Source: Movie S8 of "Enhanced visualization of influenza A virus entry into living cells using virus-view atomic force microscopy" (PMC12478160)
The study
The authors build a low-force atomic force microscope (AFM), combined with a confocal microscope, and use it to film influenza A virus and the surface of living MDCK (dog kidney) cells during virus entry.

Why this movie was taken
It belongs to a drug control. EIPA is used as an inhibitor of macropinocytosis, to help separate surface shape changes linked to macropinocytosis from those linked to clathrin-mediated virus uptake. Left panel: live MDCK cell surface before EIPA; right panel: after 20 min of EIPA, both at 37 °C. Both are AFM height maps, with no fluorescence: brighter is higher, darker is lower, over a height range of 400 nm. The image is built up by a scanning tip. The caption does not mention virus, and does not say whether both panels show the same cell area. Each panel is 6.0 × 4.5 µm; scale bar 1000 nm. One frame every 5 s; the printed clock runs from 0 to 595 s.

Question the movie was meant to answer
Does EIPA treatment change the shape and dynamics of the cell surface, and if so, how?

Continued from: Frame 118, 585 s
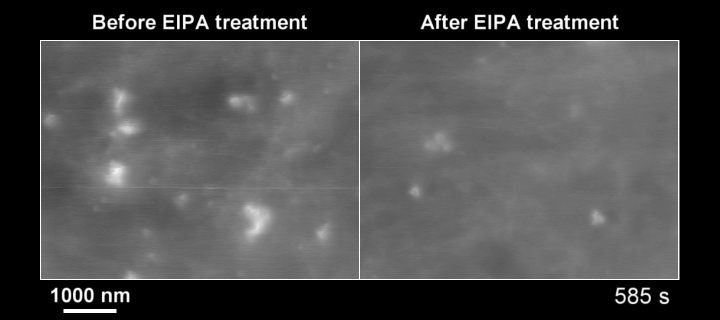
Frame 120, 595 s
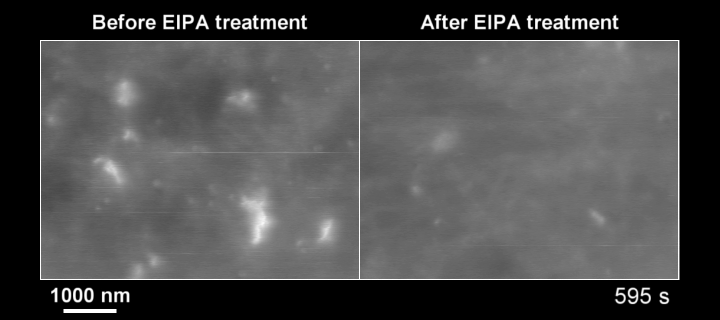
Before EIPA, the cell is still building ridges as the movie ends, while neighbouring protrusions shrink, so actin turnover remains local. The lower crescent loses its hollow and lengthens from about 0.7 to 1 µm, straightening instead of closing as a cup. The tall patch at left narrows to a slanted ridge by 590 s and gains a hooked end. The upper-left upright ridge broadens, while its crosswise partner shrinks to a small bump. Near the top, a protrusion opens into an arch at 590 s, then partly sinks as its neighbour disappears.

After EIPA, the cell begins to lower all three main bumps: the two compact ones drop from about 80 to 50 nm, and the lobed patch narrows to about 0.4 µm.

Over ten minutes, the treated membrane rarely builds tall ridges, consistent with weakened Rac1/Cdc42-driven actin expansion, yet it keeps raising small bumps, many from the edges of dimples, as clathrin pits do when they close in other cells (PMC5953504). The panels may show different areas, and no macropinosome was seen to seal, so the movie supports reduced ruffle-like activity but does not measure uptake.

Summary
The apical membrane of an MDCK cell lies over an actin cortex, where local filament assembly probably raises protrusions and disassembly lets them sink. Height maps cannot separate small ruffles from clustered microvilli. Before EIPA, the cell remodels its protrusions throughout the ten minutes. It builds a U-shaped wall by 120 s and breaks it up by 150 s. It extends ridges at about 15 nm/s (290-310 and 335-360 s), expands two neighbouring sites in a burst at 445-455 s and dismantles them by 470 s. It ends with a ridge about 1 µm long at 595 s. Curved walls repeatedly open, straighten or collapse, and none visibly seals as a macropinocytic cup.

After 20 min of EIPA, the cell still raises and loses small bumps, about seven at 210 s and two at 470 s. Some last: one stands from about 15 s to past 120 s, and one site persists from 485 s to the end, spreading to nearly 0.5 µm at 505-520 and 570-585 s. Many others rise from one side of a dimple about 0.1 µm wide and cover it within 5-10 s. That resembles the closing of clathrin pits in other cells (PMC5953504, PMC10393992), but nothing here marks clathrin. The loss of ridges fits weakened Rac1/Cdc42-driven actin growth, which is not measured here.

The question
The movie answers partly. With EIPA, the surface is smoother. Protrusions taller than roughly 40 nm number about 10 per frame before and 2 after (medians), and cover 0.72 against 0.04 µm² of the 27 µm² field; the longest in a typical frame is 0.73 against 0.24 µm. The difference holds in every quarter of the movie. The untreated surface does not smooth during its ten minutes, so scanning for that long does not by itself remove protrusions. The dynamics change selectively: large extension, splitting and merging largely disappear, while small bumps keep turning over. Crediting EIPA is less certain. The panels may show different areas and no vehicle or washout is shown. In the study's Movie S4, without stated drug, protrusions cover about 0.22 µm² at 37 °C, so untreated cells vary about threefold, though still above the treated level. Its EIPA Movie S9, a small field, is also mostly smooth. Reduced macropinocytosis is inferred, since neither sealing nor uptake is seen.

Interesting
1. In treated membrane, bumps grow from the edges of dimples, for example at 255-270, 275-280, 390-395, 495-505, 545-555 and 565-575 s. Of ten sharp, persistent dimples followed, nine gained a bump within 20 s, against about 20% for the same places at other times; the same order occurs before EIPA (470-480 s). Clathrin pits closing under an actin swelling would explain this, implying that this route continues in EIPA; Movie S9 shows a virus taken up beneath such a swelling. Microvilli starting at pits (PMC13200699) are an alternative. I am confident of the order, moderately of the cause. Test with fluorescent clathrin and dynamin, plus Arp2/3 inhibition.

2. The treated cell can sustain height and survival, but rarely sideways growth: one bump lasts over 100 s and another reaches about 110 nm at 365 s, yet neither makes a ridge. Upkeep and expansion may use different actin regulators. I am moderately confident of the pattern, less of the cause. Test by tracking bump lifetimes and areas with and without EIPA, then with formin or Rac1 inhibitors.

3. Before EIPA, protrusions nearly flatten and return close by (370-390 and 415-440 s), suggesting assembly machinery outlasts the raised membrane. The persistent treated site at 485-595 s behaves similarly, so this may not need the drug-sensitive step. Chance reuse is possible. Test against randomised positions, with labelled actin and Arp2/3 or ezrin under the combined AFM-confocal.

